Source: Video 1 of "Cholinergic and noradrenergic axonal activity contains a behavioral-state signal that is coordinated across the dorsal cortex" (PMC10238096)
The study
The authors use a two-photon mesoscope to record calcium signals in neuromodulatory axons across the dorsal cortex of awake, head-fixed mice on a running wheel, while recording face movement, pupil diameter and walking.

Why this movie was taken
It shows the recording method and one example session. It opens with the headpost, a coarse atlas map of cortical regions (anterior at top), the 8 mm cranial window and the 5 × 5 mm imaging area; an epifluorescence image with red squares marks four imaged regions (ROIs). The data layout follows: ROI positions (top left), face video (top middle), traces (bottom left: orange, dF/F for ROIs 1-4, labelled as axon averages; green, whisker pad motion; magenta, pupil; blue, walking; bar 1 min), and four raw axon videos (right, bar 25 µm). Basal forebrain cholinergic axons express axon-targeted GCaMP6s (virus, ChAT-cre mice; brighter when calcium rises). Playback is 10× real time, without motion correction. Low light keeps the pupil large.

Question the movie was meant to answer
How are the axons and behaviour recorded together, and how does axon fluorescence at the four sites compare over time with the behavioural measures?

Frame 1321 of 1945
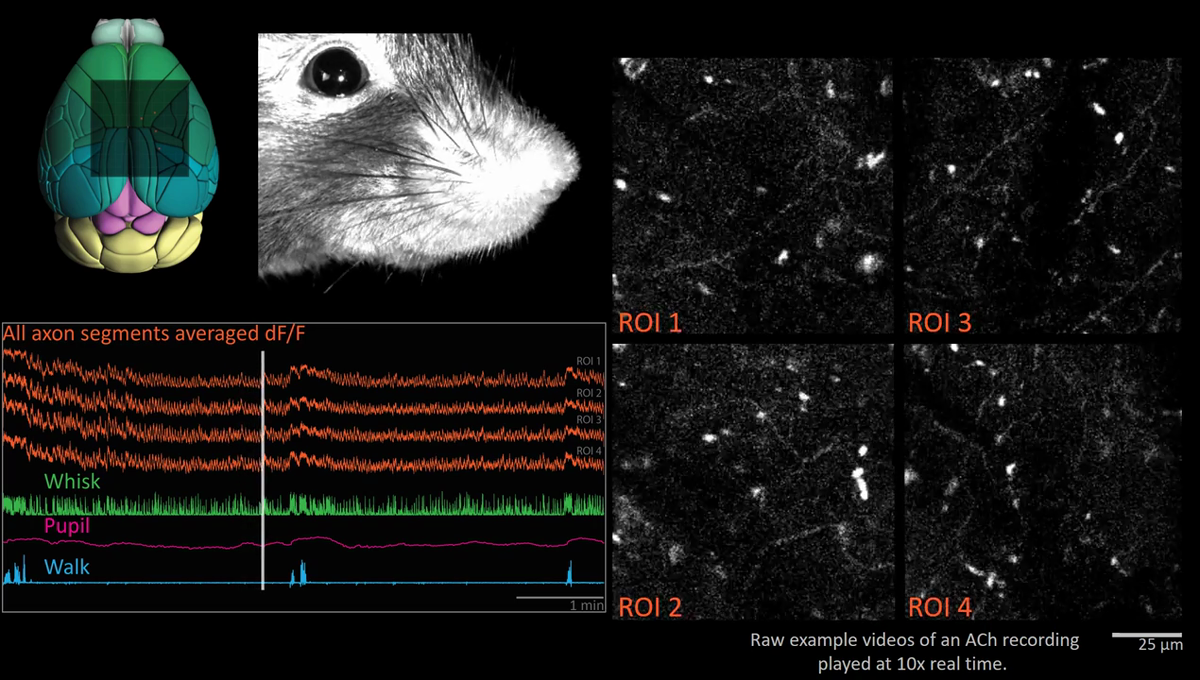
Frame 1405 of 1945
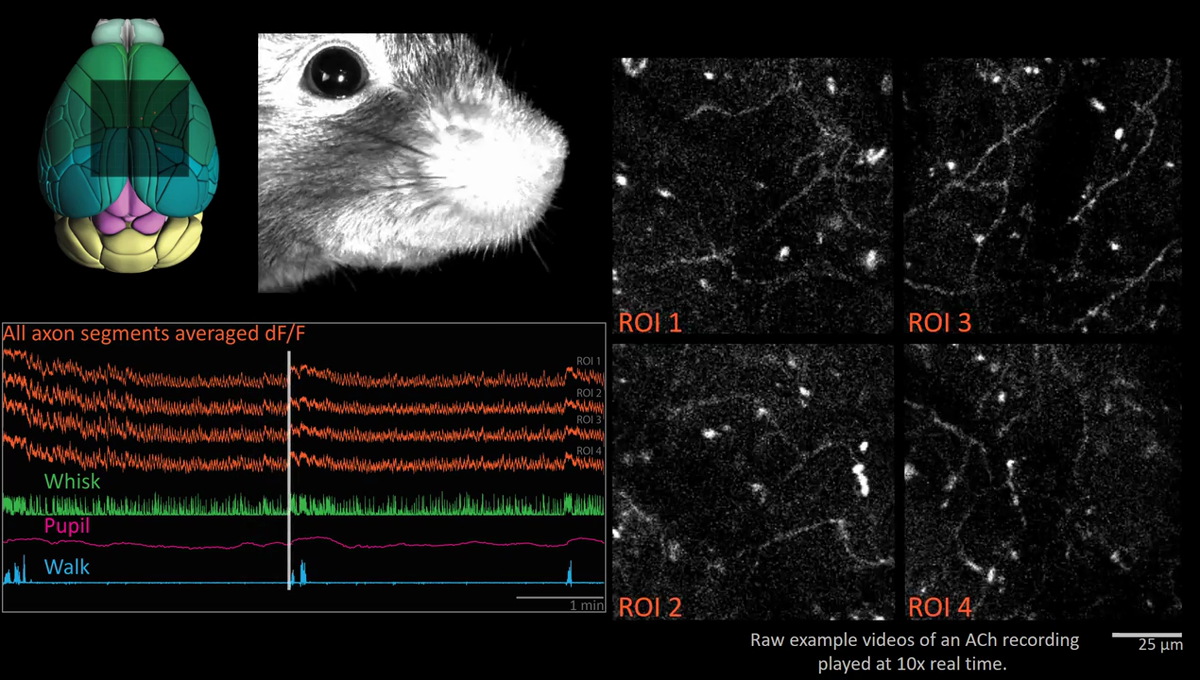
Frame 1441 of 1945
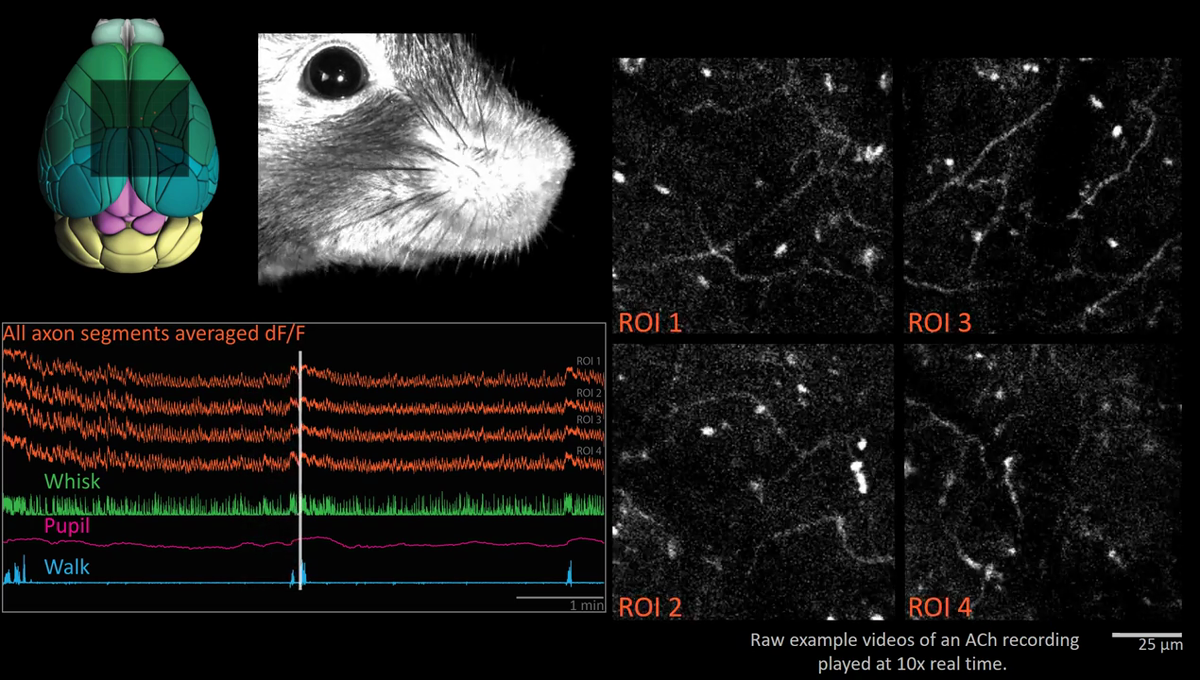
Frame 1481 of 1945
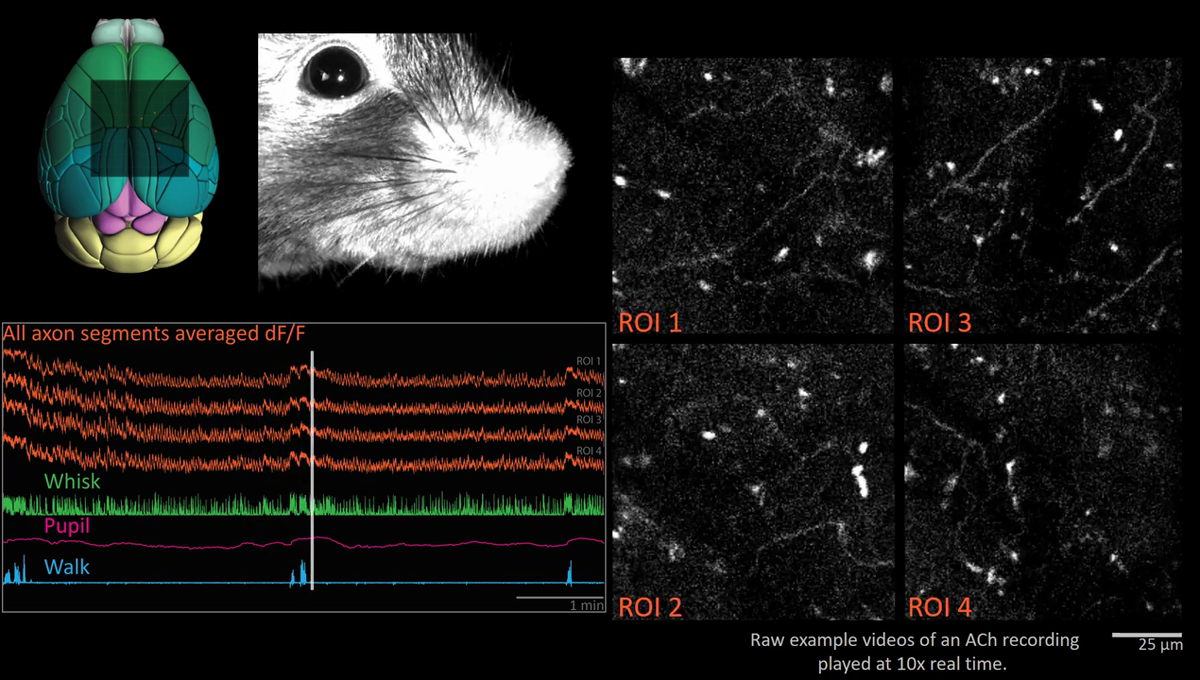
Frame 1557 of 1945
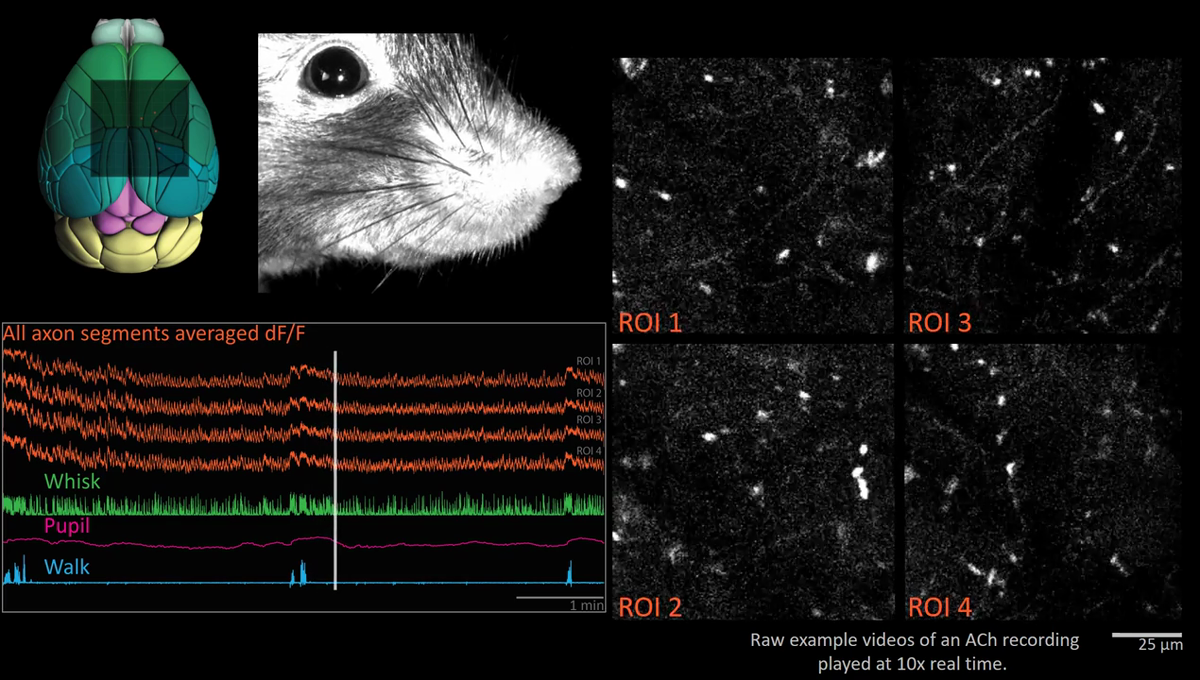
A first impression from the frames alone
Axon calcium drops and reloads between walking bursts about 7 s apart while the pupil stays wide. The averages step up, dip by a third or more and climb again. In the raw video, thin branches dim within about 2 s, while the tissue holds one displaced position and compact spots do not dim. ROI 4 has the deepest notch and roughly equal peaks, whereas ROIs 1-3 have a larger second peak. GCaMP6s decays over seconds, so the true dip in firing was probably sharper than the trace (established kinetics plus inference). This suggests a fast movement-locked component on a slower arousal component, with the balance differing between sites.

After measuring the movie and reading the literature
Acetylcholine axons dim briefly when the whiskers pause
In one pause between two short walks, a mouse's acetylcholine fibres lost most of their extra brightness for about two seconds, most likely because the whiskers also stopped moving, and the paper already plots what is almost certainly this episode and describes the link.

Limits first. This is one notch in one animal, seen in four of four sites recorded together. Its cause cannot be tested here: there is no second marker in these axons, no spike record, and too few walking gaps. The one other movie carries no behaviour trace.

The dip itself is real. Between two walking bursts the axons lose 69-86% of the added raw signal at frames 1425-1429, or 55-78% in the printed averages, within about 2 s, and then regain it. The image does not shift during the fall. Bright spots hardly change, two of four sites rising and two falling 1-3%, although some of their pixels are saturated. In Video 2 mCherry axons barely fluctuate (CV 0.03) while GCaMP axons do (0.34).

What the first reader missed is that the whiskers stop too. The movie has three walking gaps. In the two where whisking continues, the axons stay high (87→75 and 86→74); when whisking then stops they fall to 50. In the third, the notch, whisking lapses and most of the added signal goes. Fitted without this bout, whisking predicts the notch shape (r 0.88, shifted null at most 0.67) and the pupil does not (0.23).

Several results go against a simple whisking rule. Walking alone also follows the shape (r 0.80). Every leave-out model misses the amplitude (test R2 below zero). ROI 4 starts to fall as walking ends, with whisking still present. Whisking pauses without walking are followed by a fall in only 28 of 44 cases (null 49%), though the mean fall is clear (4.5 against 0.3). My earlier figure of 95% came from a biased statistic and is withdrawn.

So a fast movement-linked part is supported, most likely tied to whisking. A slower arousal part is possible but not shown: adding the pupil did not improve the leave-out fit, and indicator decay could leave the same residue. A different balance between sites is not supported: peak ratios of 1.01-1.58 in the traces shrink to 0.93-1.11 in raw pixels.

The paper has this. Figure 1D plots almost certainly the same event axon by axon, with the whisking gap and wide pupil. The text gives the 1-2 s fall at the end of facial movement and explains the loose coupling to walking; Figures 2 and 3 and their supplements support it. Reimer 2016 described sustained activity and slow decay around running, and a visual cortex study favoured locomotion over face movement. Nothing biologically new remains.

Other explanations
1) Walking itself, alone or added to whisking: about 12% as main cause. For: r 0.80, and it improves the amplitude of the second peak (8.4 predicted with walking, observed 10.2). Against: 2 of 2 gaps with continued whisking stay high; train R2 0.23 against 0.63. 2) Focus or motion artefact: about 4%. For: position differs between peaks, blobs partly saturated, ROI 4 blob dip in the first burst. Against: constant lateral shift and little blob dimming in the notch, flat mCherry in Video 2 and in Fig 2F. 3) Active suppression of cholinergic cells: about 4%; not needed, because the paper reports a 1-2 s fall at whisking offset; untested. 4) Separate question, a true site difference in a fast/slow mix: about 8%; order not kept in raw pixels, 1 event.

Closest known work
Nearest: PMC10238096, the source paper (opened): same behaviour and almost certainly the same event; nothing biological is left as new, only the explicit measurement of this gap. PMC5105162, Reimer 2016 (opened, passages): ACh axons sustained during running, slow decay after it with the pupil; running periods under 2 s apart were lumped and offsets needed 10 s of quiet. PMC11281783 (opened, passages): cholinergic axons in visual cortex as a binary locomotion state, locomotion a better correlate than face movement, which speaks against whisking as a general rule. PMC13326863 (abstract only).

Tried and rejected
Withdrawn from my first report: '95% of 44 pauses show a drop'. That statistic took a minimum and gives 79% at any time; the fair count is 28 of 44. Also withdrawn: the joint-fit comparison as main evidence, since a check included the bout; replaced by leave-out fits. Lateral drift in the notch: rejected. Focus: unlikely, not excluded. Repeated frames: none found in the raw panels. Pupil as driver of the notch: rejected, r 0.23. Walking as driver: less likely, not excluded. Uniqueness: 17 of 322 non-walking two-step falls are as large, mostly in the early decay. ROI 4 as special: not held up in raw pixels. One registration attempt failed and was redone.

